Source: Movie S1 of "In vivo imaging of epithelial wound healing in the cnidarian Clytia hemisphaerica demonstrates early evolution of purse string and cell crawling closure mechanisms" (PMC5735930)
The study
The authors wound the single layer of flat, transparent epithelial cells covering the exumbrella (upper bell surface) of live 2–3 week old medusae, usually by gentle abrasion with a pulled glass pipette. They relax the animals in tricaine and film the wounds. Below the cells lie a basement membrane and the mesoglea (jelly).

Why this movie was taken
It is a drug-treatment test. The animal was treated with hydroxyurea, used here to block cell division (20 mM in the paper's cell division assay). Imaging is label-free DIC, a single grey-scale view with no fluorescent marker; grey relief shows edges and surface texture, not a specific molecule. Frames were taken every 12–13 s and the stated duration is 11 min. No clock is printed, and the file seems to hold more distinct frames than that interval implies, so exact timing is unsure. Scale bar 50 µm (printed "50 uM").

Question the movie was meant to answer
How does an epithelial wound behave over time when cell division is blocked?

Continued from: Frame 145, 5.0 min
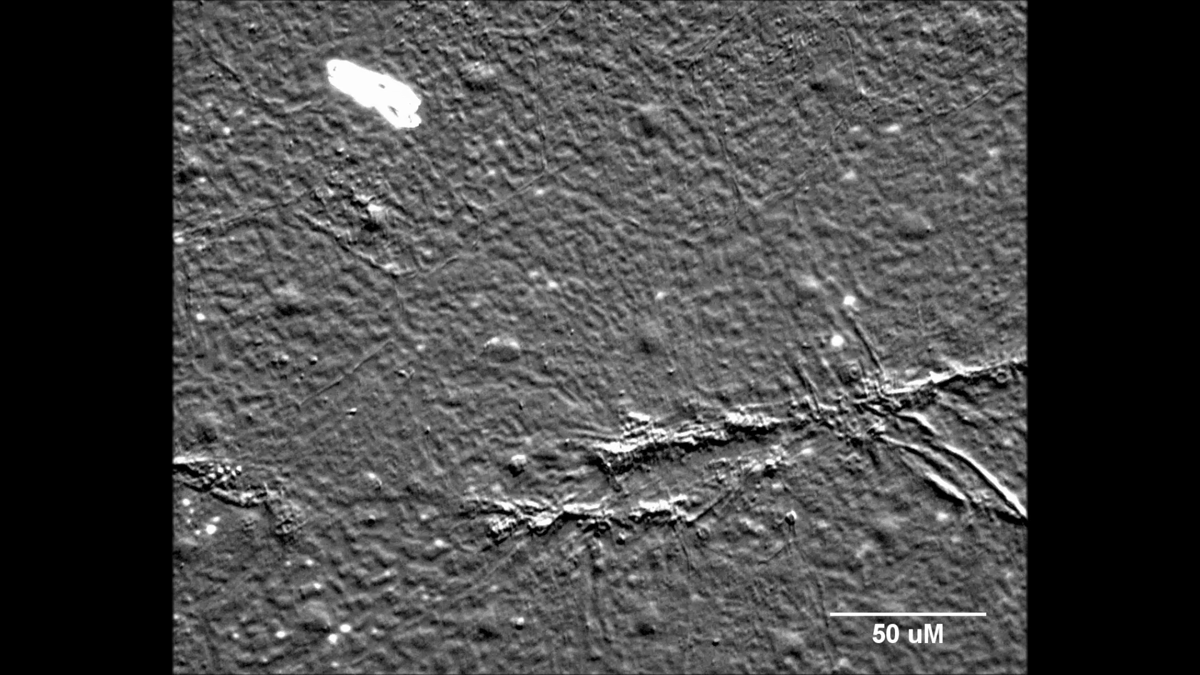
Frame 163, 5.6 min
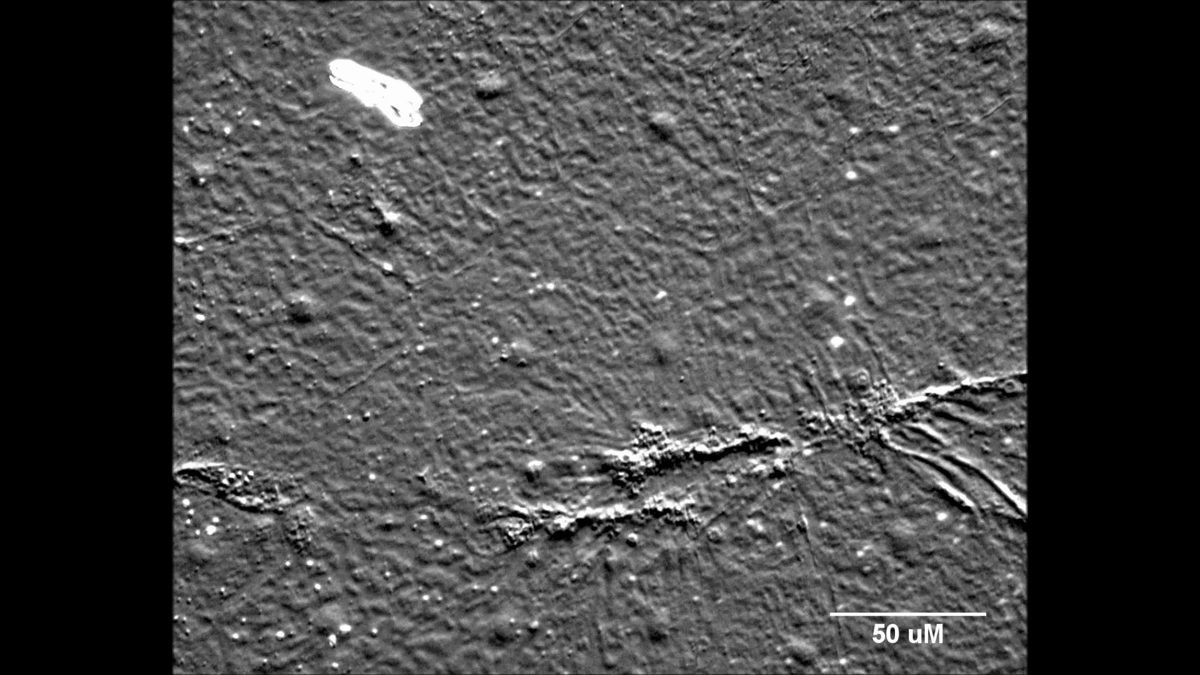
Existing cells are still closing the wound at a nearly constant pace, between 4 and 5 µm per minute. The gap narrows from about 14-15 to roughly 11-12 µm mid-wound, beyond the sheet's shared slide of about 5 µm. The epithelium 20-25 µm behind the margins converges by just over 1 µm, less than half of the margins' gain, so more of the advance now comes from the marginal cells themselves.

Toward the narrow end, granules along the lower front now lie almost against the upper margin. The remaining opening is therefore shortening as well as thinning, which supports zipping from the already joined tip. Both margins carry thicker granular clumps, probably cell remains gathered as the fronts converge, although focus shifting back toward surface particles exaggerates them and fades the cell borders. Folds still radiate from the joined neck, so the surrounding sheet probably remains under pull. No divisions are recognisable; spreading and displacement of existing cells can explain this advance.

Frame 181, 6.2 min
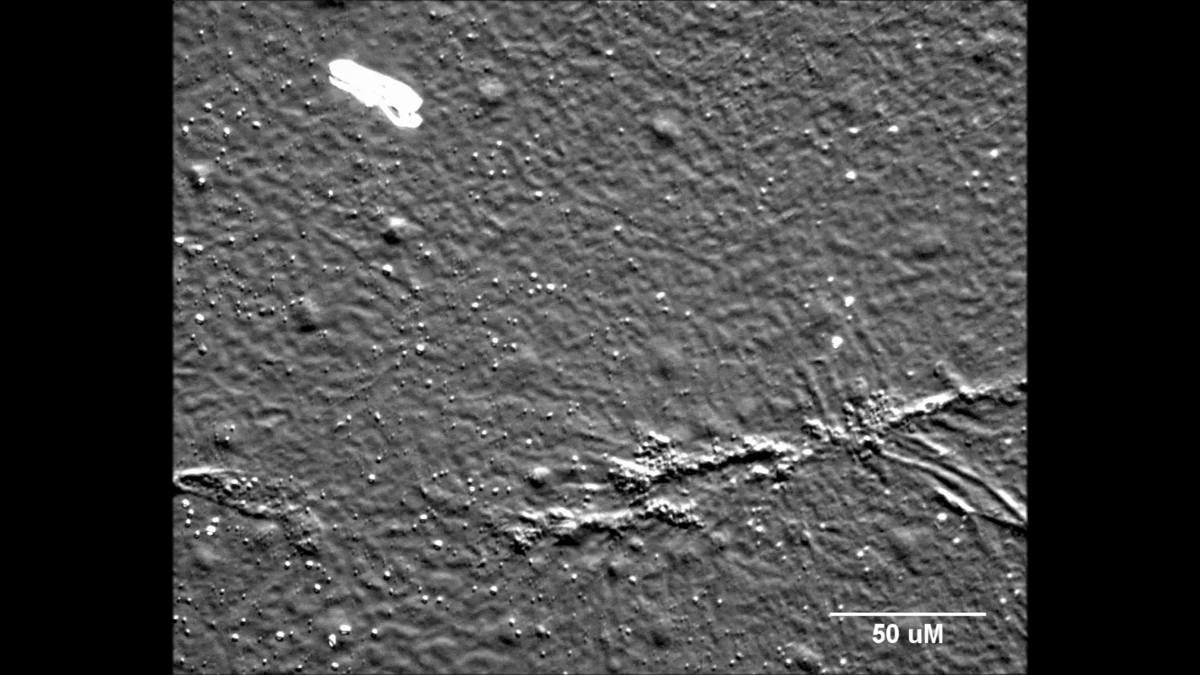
Existing cells keep closing the wound, now more slowly: the gap narrows by about 2 µm, to roughly 9 µm mid-wound, or about 3 µm per minute. Measured from the sheet on both sides, the two margins contribute about equally. The lower margin barely joins the roughly 3 µm slide, but the epithelium 20-25 µm behind it lags almost as much, so that whole side is being drawn toward the wound and the lower front need not be crawling harder. Slowing is expected as the exposed ground runs out, but a focus change makes its size uncertain.

Toward the narrow end, the upper margin has come down almost onto the lower front's granules and now runs nearly unbroken into the joined neck. Zipping has probably extended a little further. Folds still cross and radiate from the neck, so that tissue is probably still strained. The fading of the lower folds reflects focus moving toward surface particles, not relaxation. No divisions are recognisable.

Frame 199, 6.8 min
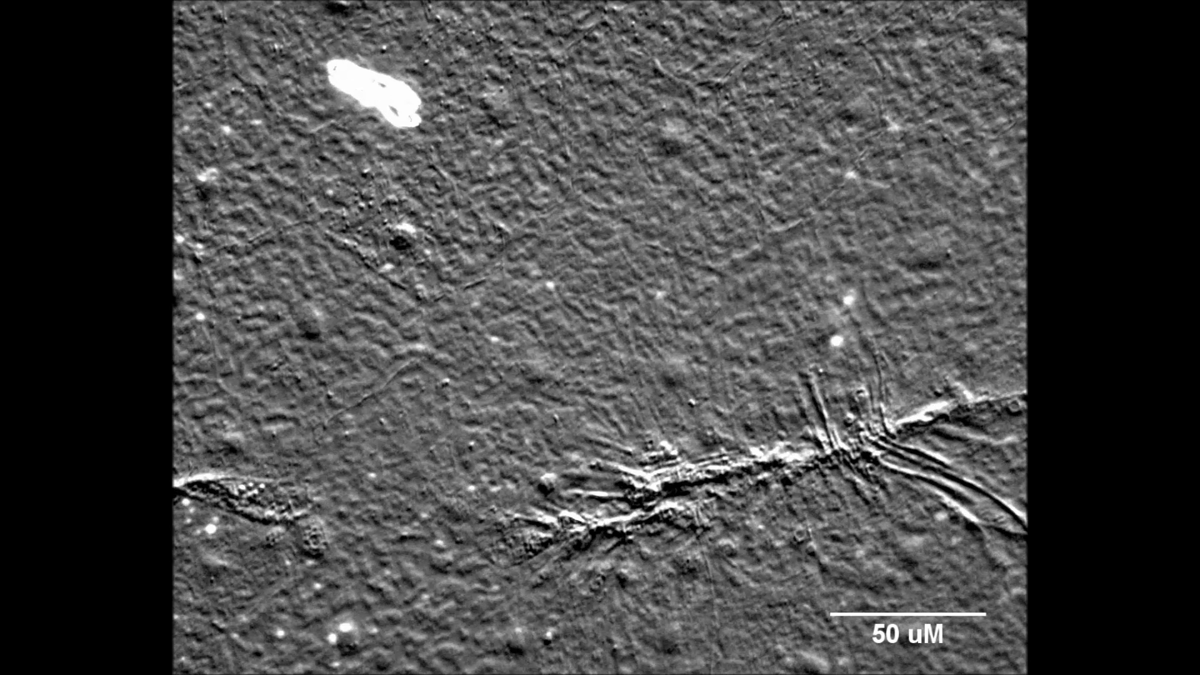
Existing cells have nearly brought the two margins together: the gap falls from about 9 to roughly 5-7 µm mid-wound, and a single ridged seam now runs from the joined neck toward the middle of the wound. Only the part near the blunt end is clearly still open, so zipping from the narrow end probably continues. Beyond the sheet's slide of 2-3 µm, the two margins contribute about equally, around 1 µm each. The epithelium 20-25 µm behind them converges by less than 1 µm, so the drawing-in of the surrounding sheet is ending as the gap disappears.

Focus drops from surface particles into the epithelium, so the width is approximate. At this plane, folds fan back from the blunt end and cross the neck sharply, confirming that their earlier fading was not relaxation. The sheet probably remains gathered and strained around the seam. Probable borders of large, flat cells reappear, with no recognisable divisions.

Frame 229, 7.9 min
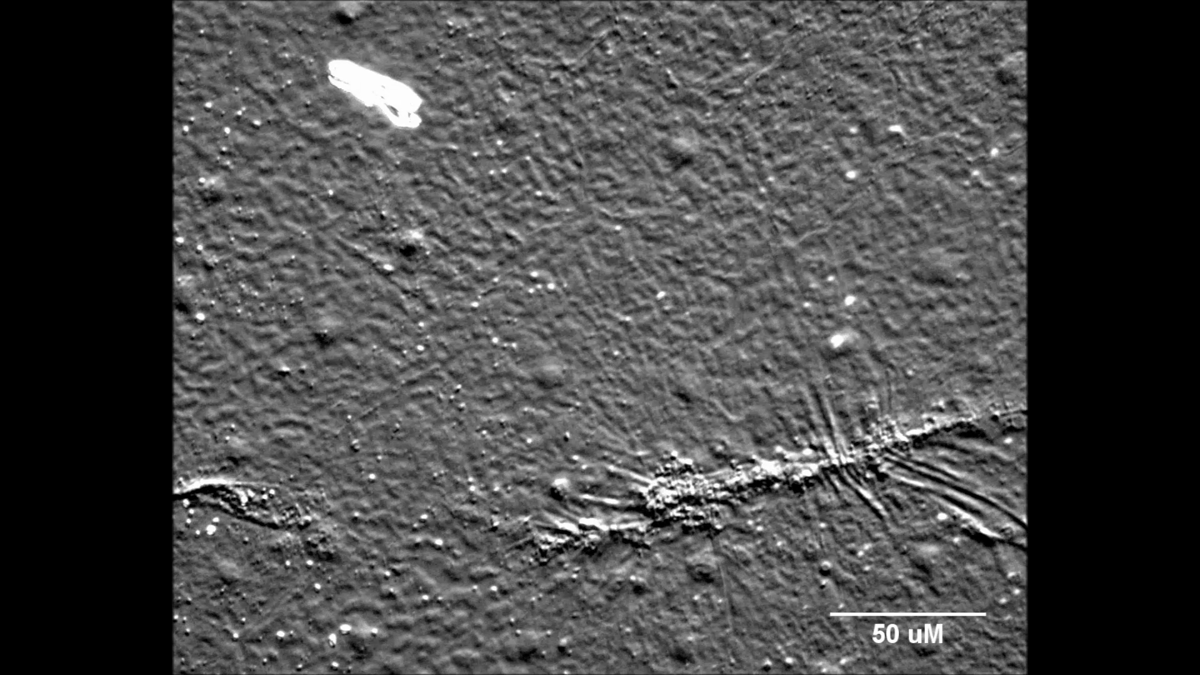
Existing cells have now brought the margins together along most of the wound. The last gap at mid-wound fills with a granular band partway through, leaving one continuous seam from there through the neck. The epithelium on the two sides converges by less than 1 µm in over a minute, so the inward movement of the sheet has almost stopped. The granules are probably cell remains swept up by both fronts and squeezed where they met; in other Clytia wounds the final contraction extrudes debris (PMC13329811), which could put them on top of the join. Focus rising back to surface particles exaggerates them. They also hide the join, so DIC cannot show whether a thin slit remains or junctions have formed.

Only a forked notch near the blunt end still looks separate, with folds running into it; this could be a small remaining opening or puckered tissue already in contact. The sheet slides a further 5 µm and the seam moves with it without reopening. Folds still cross the neck, so the joined tissue probably remains gathered and strained.

No divisions are recognisable. Near-closure within minutes fits movement and spreading of existing cells, although the drug's effect is not tested directly here.

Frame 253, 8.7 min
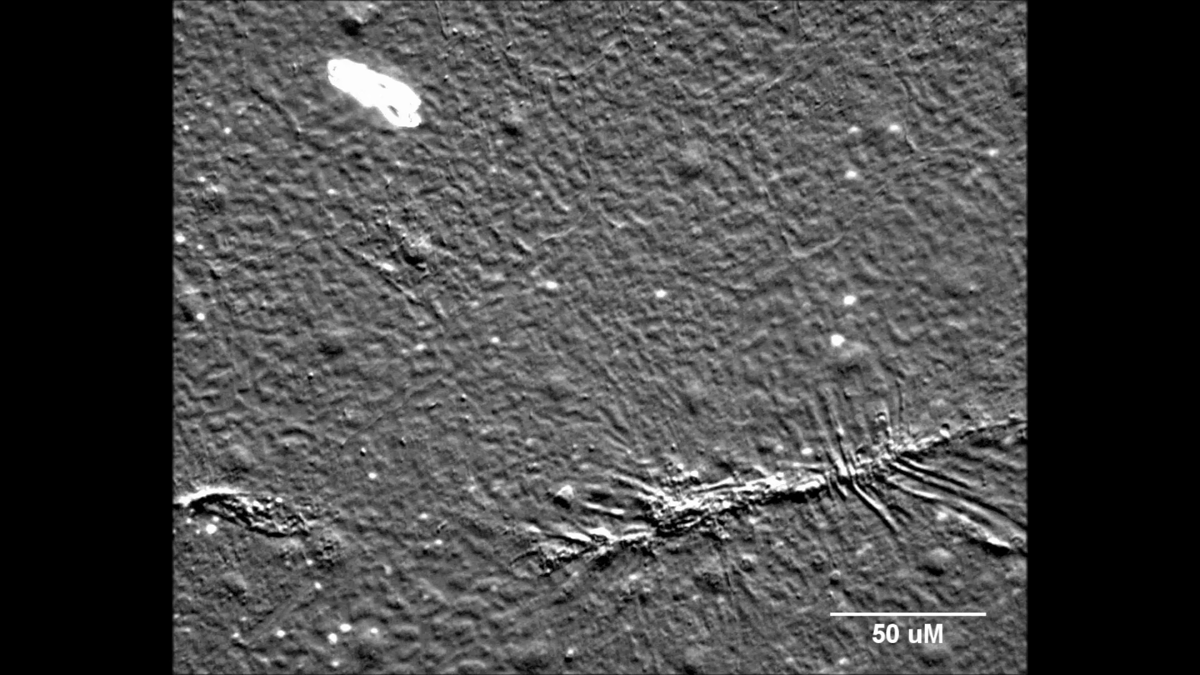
The existing cells now appear to cover nearly all of the wound, with no clear bare gap left along its middle. The joined tissue hardly changes for most of this interval. Then focus drops from the surface particles into the epithelium, and the broad granular band resolves into a narrow seam of closely packed ridges. That sharpening is therefore mostly optical, but it supports my earlier reading that much of the band was cell debris lying over the join. The ridges are probably crumpled or overlapping marginal tissue; DIC cannot show whether new junctions seal it.

At the blunt end, the forked notch now looks more like folds converging on the seam than an opening, though a small slit could remain. The seam moves about 3 µm with the sheet and does not reopen. Folds persist at both ends and fine lines run back from the lower side, so the surrounding epithelium probably remains gathered and under tension. No divisions are recognisable.

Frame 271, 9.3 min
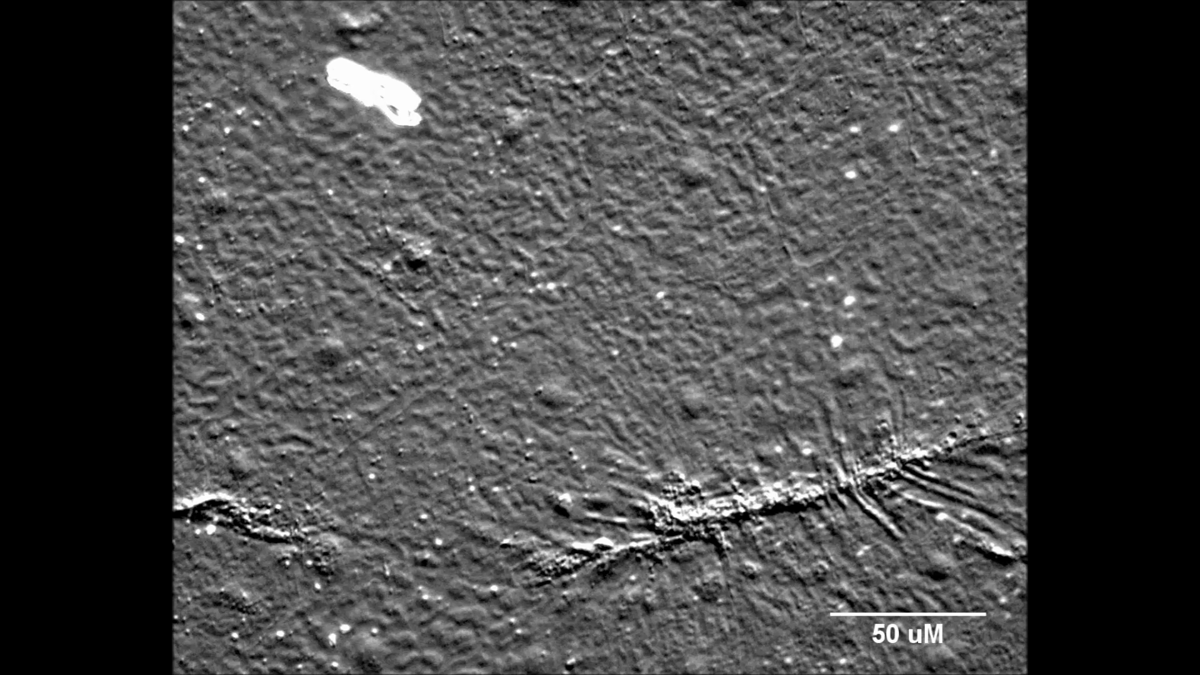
The joined epithelium holds together over this interval, with no bare gap reappearing along the seam and no clear further advance of cells. The seam, the folds crossing the neck and the granular patch in distant epithelium all slide about 2-3 µm together, while the bright particles stay put. The join is therefore strong enough to move with the sheet, through overlap, adhesion or new junctions that DIC cannot distinguish.

The seam's packed ridges gradually blur back into a granular band as focus rises to surface particles. This again suggests that cell remains lie over the crumpled marginal tissue. Folds above the blunt end soften at the same time, so this cannot be taken as relaxation. Those at the neck remain distinct, and a fine line still runs back from the lower side, so some strain probably persists.

A smooth wedge between the folds at the blunt end could be covered tissue or a small remaining slit. No divisions are recognisable.

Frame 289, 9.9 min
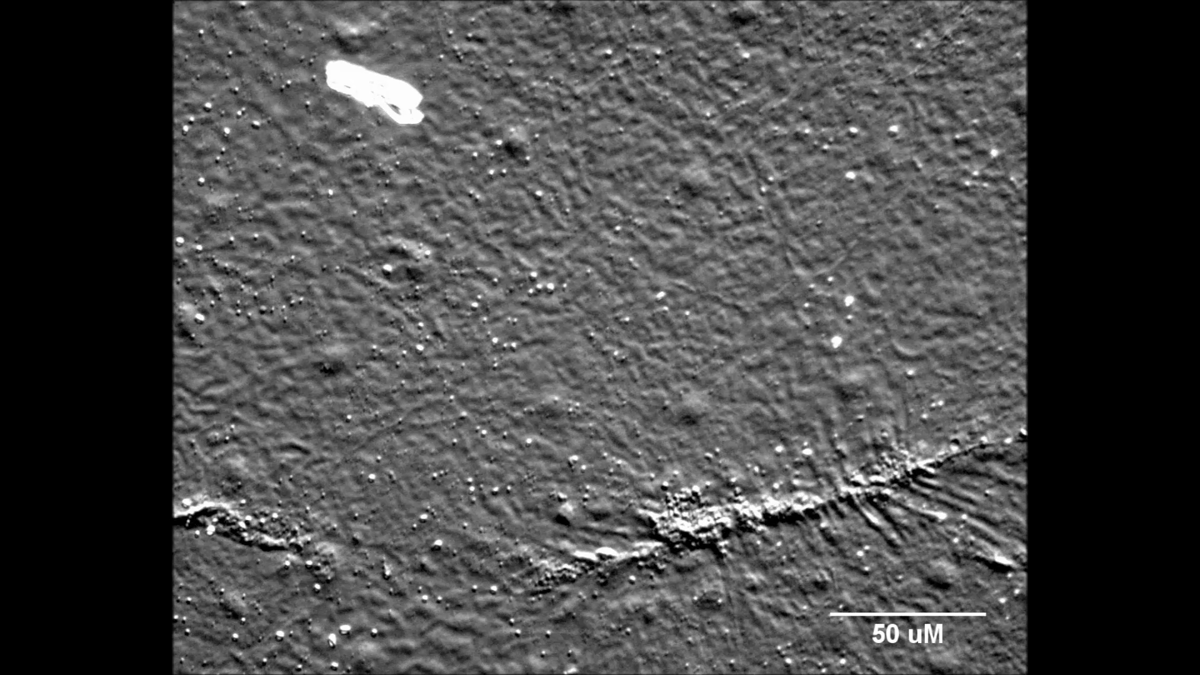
The joined epithelium stays closed, and no bare gap reopens. The seam, its folds and the granular patch in distant epithelium slide together by about 2-3 µm while the bright surface particles barely move, so the join still holds as the sheet shifts.

The granular band becomes uneven. Near the blunt end it gathers into a compact clump of small rounded bodies, while toward the neck it looks narrower. The epithelium on the two sides of the seam no longer converges, so tissue beneath is probably not drawing together any further. Focus rising to the surface particles brings the bodies into view, so they are probably cell remains lying above the sheet where the last margins met. The same focal change softens the folds at the neck, so their fading is not evidence of relaxed tension.

The smooth wedge at the blunt end is now less distinct beside the clump, so a small slit there seems less likely but could be hidden by debris. No divisions are recognisable; existing cells appear sufficient for closure, although DIC cannot show whether a functional seal has formed.

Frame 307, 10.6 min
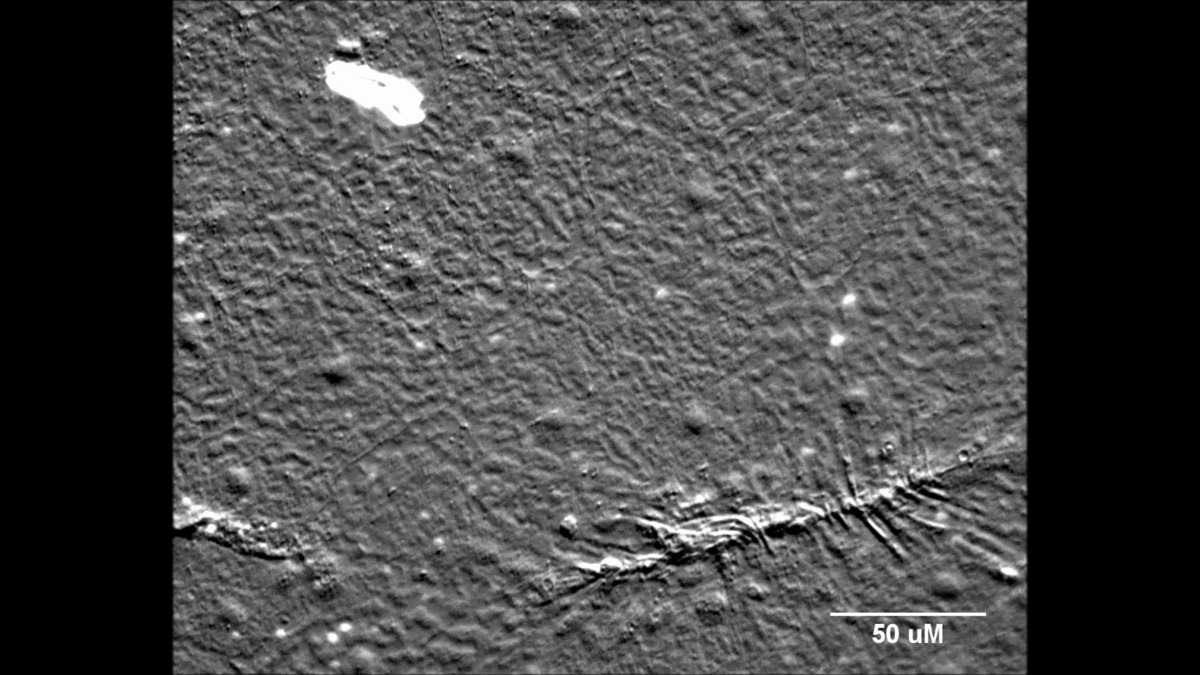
The existing epithelial cells keep the wound covered, and nothing reopens. Focus drops early from the surface particles into the sheet, where the seam appears as closely packed, overlapping ridges, broadest near the blunt end where the last gap closed. The rounded bodies clumped there vanish with that focal change, which confirms that they lay above the sheet.

Once the plane is steady, the ridges keep nearly the same arrangement and slide about 2 µm with the sheet. Folds still cross the neck and converge at the blunt end, so the tissue probably remains gathered and strained, not yet smoothed out. No bare wedge is evident, though DIC cannot exclude a tiny slit or show new junctions.

No divisions are recognisable. A gap first about 40 µm wide was covered within minutes, far faster than new cells could plausibly supply tissue, so spreading and displacement of existing cells appear sufficient. Hydroxyurea did not prevent closure, but without an untreated comparison a subtler effect on speed remains possible.

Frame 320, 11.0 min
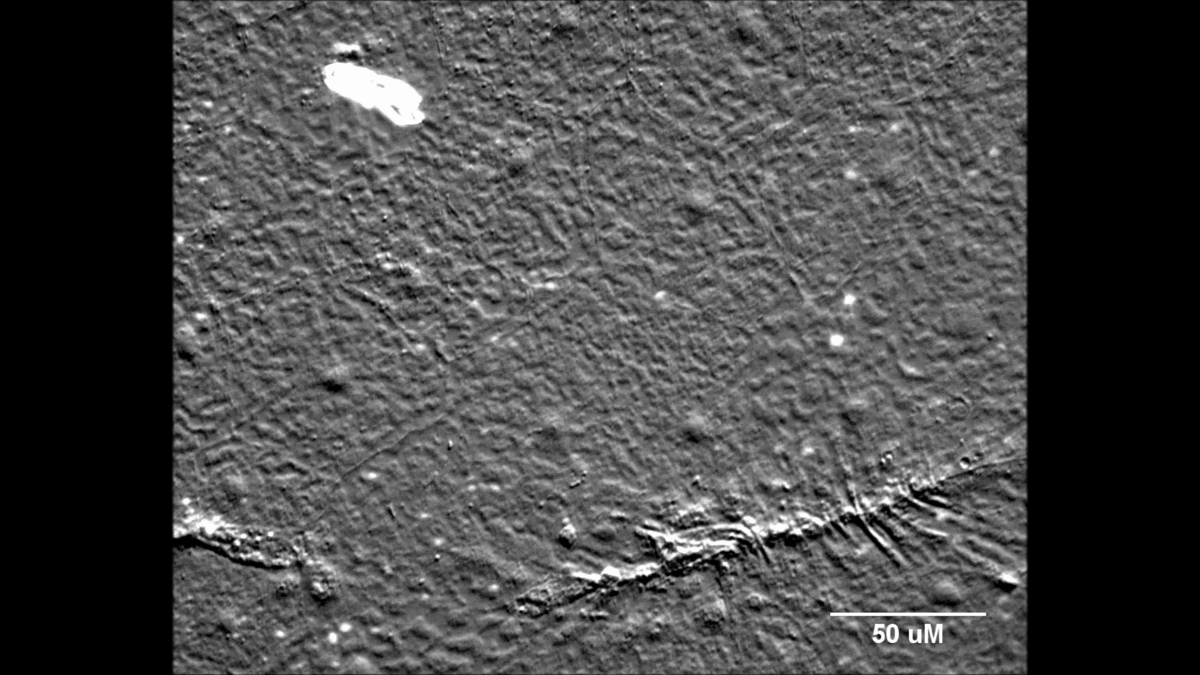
The existing epithelial cells keep the wound closed to the end of the recording. The seam and the granular patch in distant epithelium slide together by about 3 µm, evenly over the interval, while the bright particles stay nearly fixed, so the joined tissue still moves as one sheet. The epithelium on the two sides of the seam neither converges further nor draws apart measurably.

In the last step focus settles deeper, and longer stretches of probable cell borders appear, meeting at angles around large, flat cells. The seam also looks more compact and the outer ridges near the blunt end fade, but that coincides with the focal change and does not show tissue smoothing out. Folds still cross the neck, so strain probably persists.

A tapered granular strip beyond the blunt end comes back into view. It was visible about a minute ago and faded with focus, so it is a lasting structure: trapped cell remains, folded tissue or, less likely, a small unsealed slit. No divisions are recognisable; cell movement and spreading remain the simplest explanation for closure.

